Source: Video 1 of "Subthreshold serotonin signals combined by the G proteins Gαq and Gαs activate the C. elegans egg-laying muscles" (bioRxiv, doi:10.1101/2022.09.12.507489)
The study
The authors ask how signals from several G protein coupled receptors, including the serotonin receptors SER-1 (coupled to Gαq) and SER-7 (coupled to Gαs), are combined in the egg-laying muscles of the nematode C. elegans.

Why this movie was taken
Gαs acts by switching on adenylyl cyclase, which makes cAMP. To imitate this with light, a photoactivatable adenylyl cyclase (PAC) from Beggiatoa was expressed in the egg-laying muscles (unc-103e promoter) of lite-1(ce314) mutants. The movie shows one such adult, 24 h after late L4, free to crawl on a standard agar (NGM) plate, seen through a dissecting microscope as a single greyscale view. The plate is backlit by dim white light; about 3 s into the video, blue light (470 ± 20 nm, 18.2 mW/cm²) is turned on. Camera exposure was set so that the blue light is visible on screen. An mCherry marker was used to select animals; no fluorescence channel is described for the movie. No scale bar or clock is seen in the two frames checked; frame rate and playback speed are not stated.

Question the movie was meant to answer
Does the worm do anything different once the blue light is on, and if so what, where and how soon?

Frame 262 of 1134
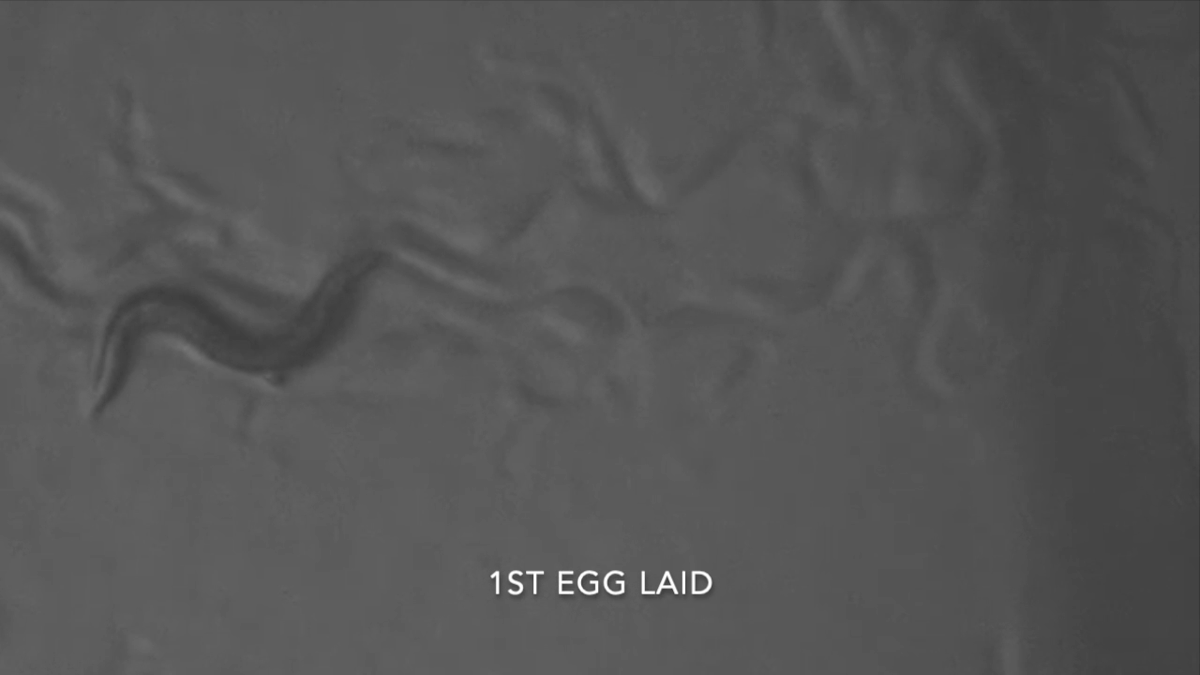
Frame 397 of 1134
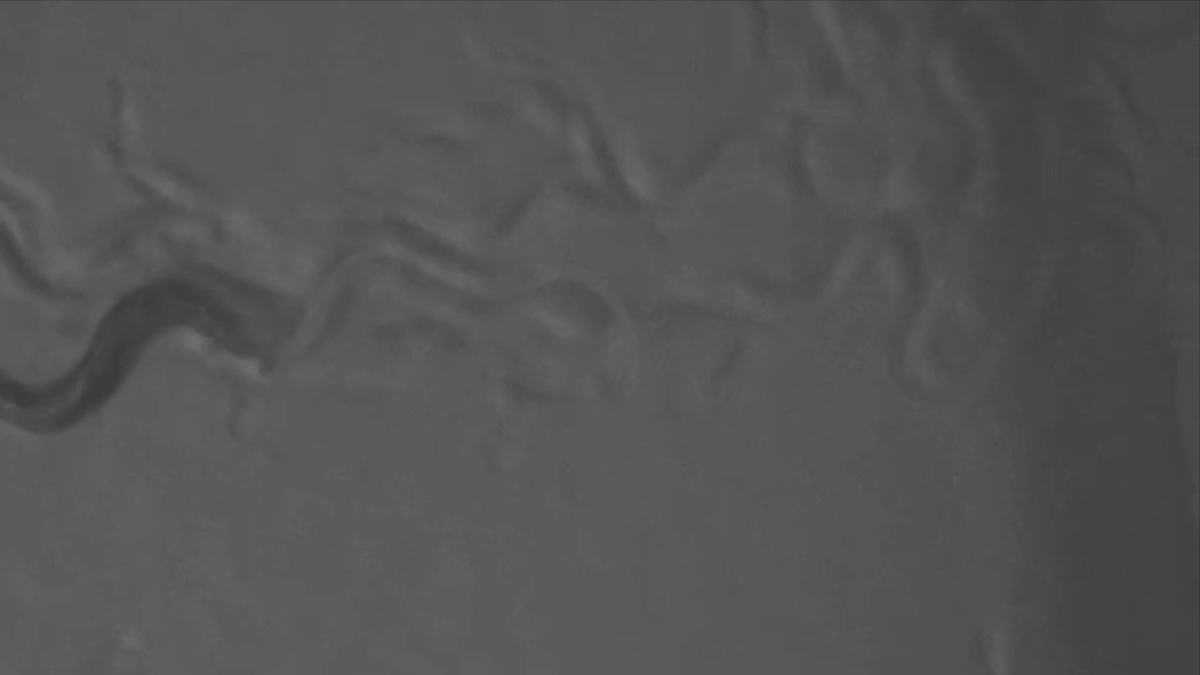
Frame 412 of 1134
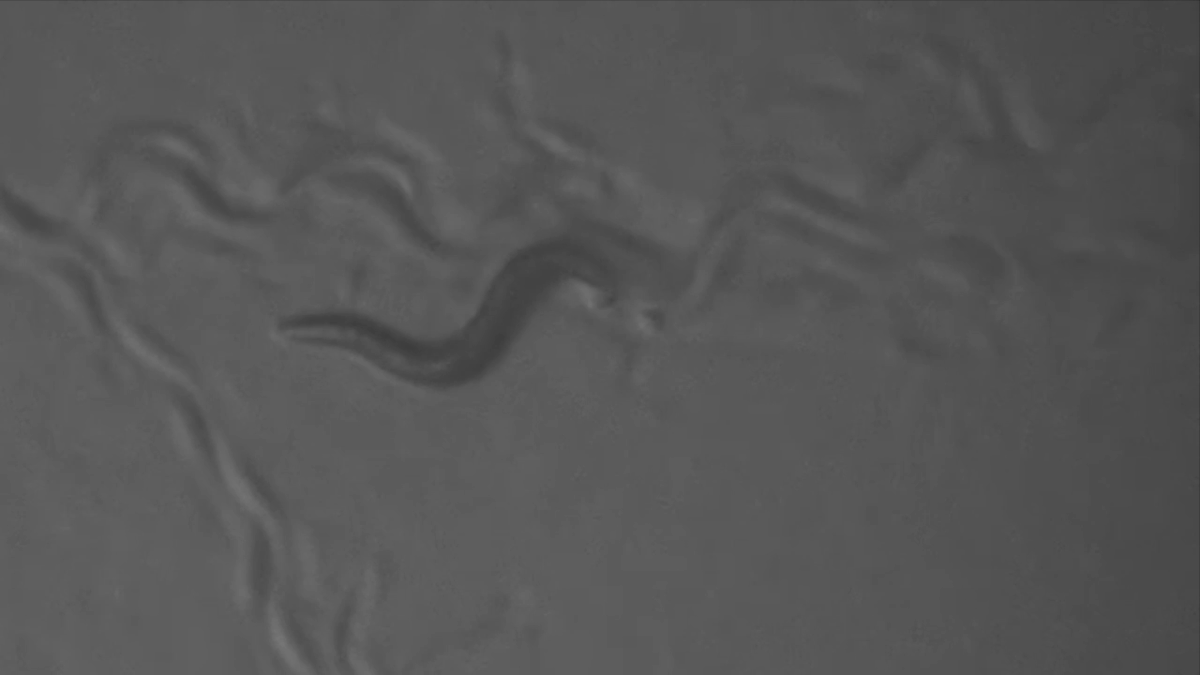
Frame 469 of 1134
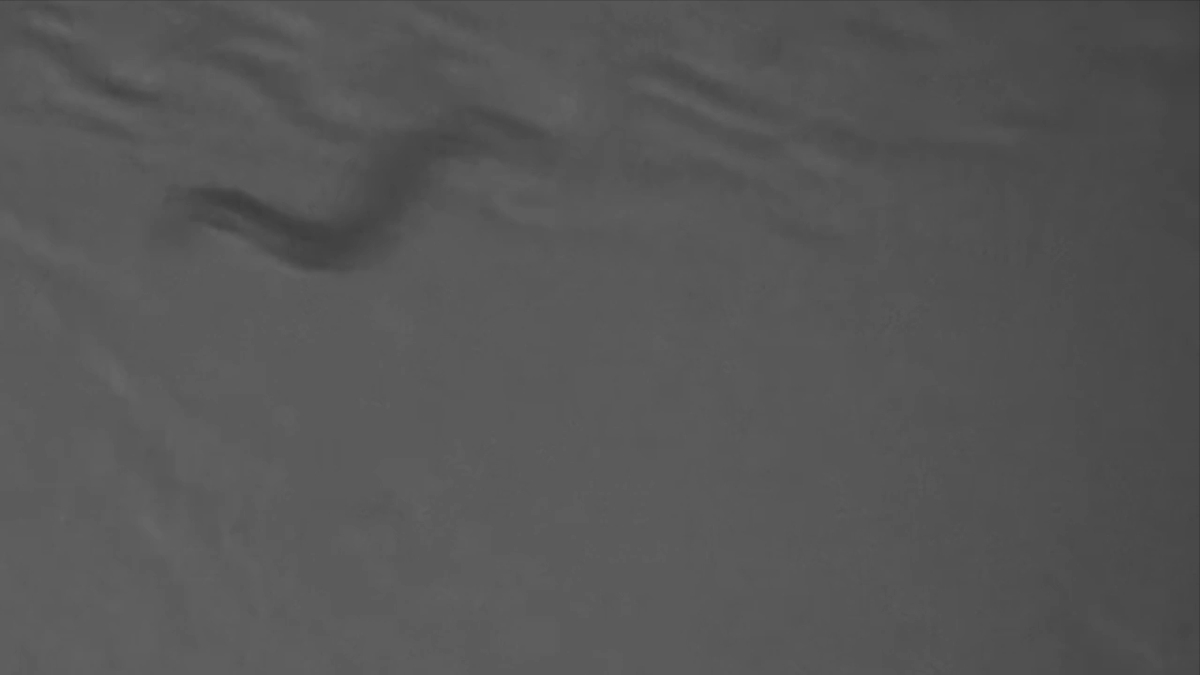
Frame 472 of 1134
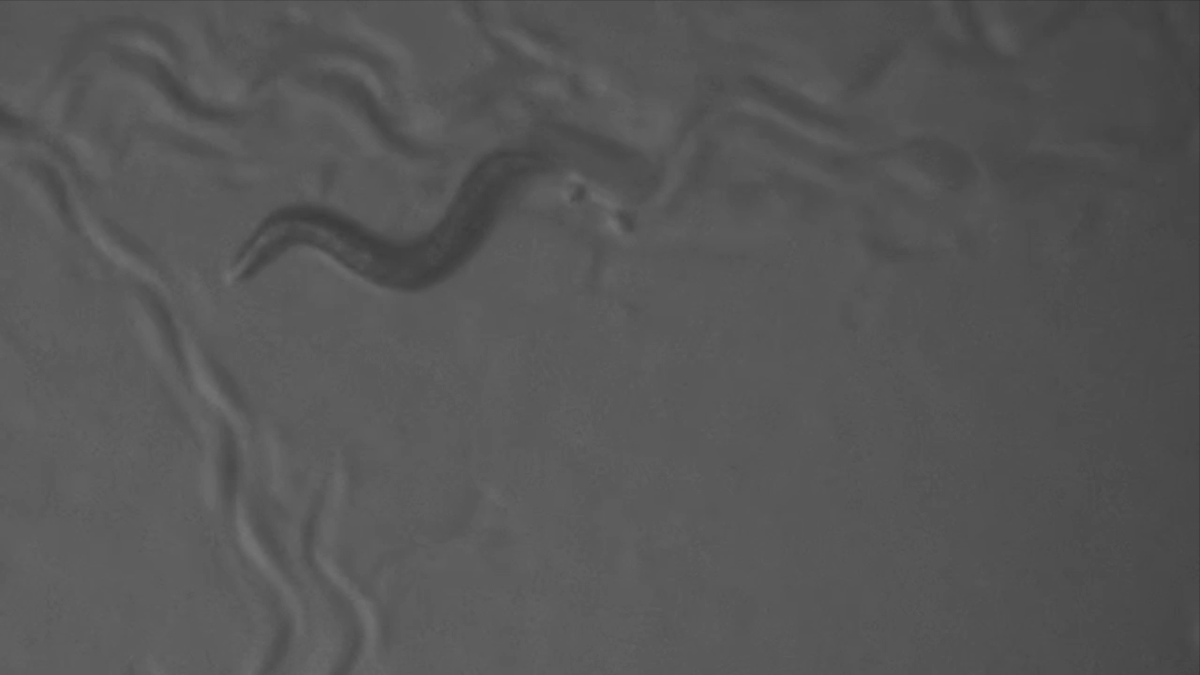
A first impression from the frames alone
A sustained light stimulus gives separate, abrupt expulsions, not a held-open vulva. Frames: eggs come out one at a time; eggs five and six each appear within about two frames, with waits of 88 frames or more between eggs, while the light stays on. Inference: cAMP acts as a permissive signal that raises muscle excitability, while something else sets each contraction: calcium spikes, motor input, or an egg arriving at the vulva. That matters for how Gαs and Gαq signals combine.

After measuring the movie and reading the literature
Steady cAMP light, eggs released one by one
With blue light held on to make cAMP in one worm's egg-laying muscles, six of six eggs came out singly and suddenly with uneven pauses, but worms lay this way normally and under other steady stimuli, and the film cannot show what times each egg.

The tests that would decide the mechanism cannot be run here: there is no calcium signal, no block of motor input and no view of eggs queueing in the uterus. What follows separates what is seen from what is inferred.

A worm carrying a light-driven cAMP-making enzyme in its egg-laying muscles is filmed while blue light is switched on at frame 113-115 and stays on. Six of six eggs then appear singly, at frames 249, 337, 479, 595, 759 and 1053, with gaps of 88, 142, 116, 164 and 294 frames, roughly 3-10 s by the caption's timing. Each is a sharp change at the vulva against a quiet patch on the other flank. In a continuous trace of the second half, the three eggs are the largest events, and nothing else reaches half the smallest. Eggs 1, 5 and 6 appear inside a two-frame step; the others take 4-6 frames. Video refresh frames do not explain this. Egg 3 follows directly after the plate was moved.

'Not a held-open vulva' is not established. The outline is smooth before eggs 2, 3 and 4, but laid eggs and bright edges hide the vulva in the last two intervals. Solid eggs leaving a narrow opening would emerge one by one even under steady squeezing, so separate expulsions cannot tell raised excitability from tonic contraction.

The vulva advanced 105 pixels between eggs 3 and 4, but only 16 and 13 net before eggs 5 and 6, so a full forward crawling cycle per egg is unlikely. I tried to show that the body had stopped, and that test failed its control.

The likeliest account (55%, inferred) is that cAMP puts the muscle in its normal active mode and the usual machinery times each egg. Continuous light on the HSN neurons gives five eggs in 30 s with rhythmic muscle calcium; excess Gαs in the spermatheca gives calcium pulses. The main rival (25%), sustained contraction with egg-limited release, fits the eggs laid under steady direct muscle stimulation.

The source paper labels and counts these eggs, plots totals in Fig 7C, and already proposes that serotonin raises excitability while other inputs trigger contraction. It does not report inter-egg timing or calcium under light. No other movie exists. This is one animal and five intervals: a real, ordinary pattern under a new stimulus, with its mechanism untested.

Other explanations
1. Tonic muscle contraction with release timed by arrival of the next egg and uterine pressure: about 25%. For: vulval-muscle ChR2 with 30 s of continuous light also gives eggs, described as 'sustained optogenetic vulval muscle contraction'; the last interval is longest; closure between eggs 4-6 is not visible. Against: smooth outline before eggs 2-4; eggs fall on brief vm1+vm2 transients in the source traces, though without PAC. 
2. Calcium oscillation intrinsic to the muscle, no synaptic trigger: about 12%. The spermatheca makes it plausible. Five intervals, CV 0.50, P = 0.08 for so low a CV under Poisson: undecided. 
3. One egg per forward body-bend cycle: about 5%. The vulva advanced 105 px between eggs 3 and 4 but only 16 and 13 px net between eggs 4-5 and 5-6. Small bends and back-and-forth movement are not excluded. 
4. Plate movement triggering an egg: possible for egg 3 only (1 of 6; onset 479, plate motion 461-477). 
5. Coincident spontaneous active phase: about 3%; most empty-vector worms lay nothing in 1 min of the same light, although three did lay. 
6. Codec or overlay artefact: rejected.

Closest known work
Nearest: PMC5142809 (opened), Collins 2016: 30 s continuous light on HSN-ChR2 gives 5 eggs, with rhythmic vulval-muscle calcium and eggs on a subset of transients. Same: sustained stimulus, separate eggs, similar count and time. Differs: a neuron is driven, not muscle cAMP. What is left as new: only that steady muscle cAMP also gives separate eggs, with their frame times. 
PMC12633729 (opened), Medrano 2025: vulval-muscle ChR2, 30 s continuous light, eggs laid. Same: steady stimulus direct to muscle. Differs: depolarising channel rather than cAMP; it cites Kopchock 2021 and Yan 2025, which I did not find or read. 
PMC6363226 (opened), Brewer 2019: serotonin proposed to raise vm2 excitability with a separate trigger. Same model; no PAC. 
PMC7444582 (opened): Gαs/PKA gain gives pulsed calcium in the spermatheca; different tissue. 
PMC2887794 (opened): intervals within a normal active phase are exponential, about 20 s; the movie's are shorter. 
PMC8522238 (abstract only): bPAC raises cAMP quickly in blue light, with some dark activity. 
PMC10823792 (opened, no match for PAC or cAMP).

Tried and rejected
Codec refresh as the source of sudden eggs: refresh frames do not match onsets. 
Contractions without eggs: no comparable peak from 561 to 1133 (largest non-egg 5.2); weak null, since a twitch is a few pixels and compression smooths it. 
Claim that the midbody had stopped: dropped. A dorsal-outline track stays within 8 px from 601 to 1133, but it is equally flat over 481-599, when the vulva advanced about 105 px, because the worm slides along its own track; the test fails its positive control. The earlier vulval-patch track jumped onto eggs 5 and 6. Only net spacing of egg sites is kept. 
Rhythm and slowing: CV P = 0.08, shortest/mean interval P = 0.04, lengthening rho 0.9; five intervals and several tests, not relied on. 
Body length and bend phase: mask loses the tail after light onset, not quoted. 
Plate registration across 399-477: poor match (0.68), not used; within 479-1131 the plate is stable to 3 px.

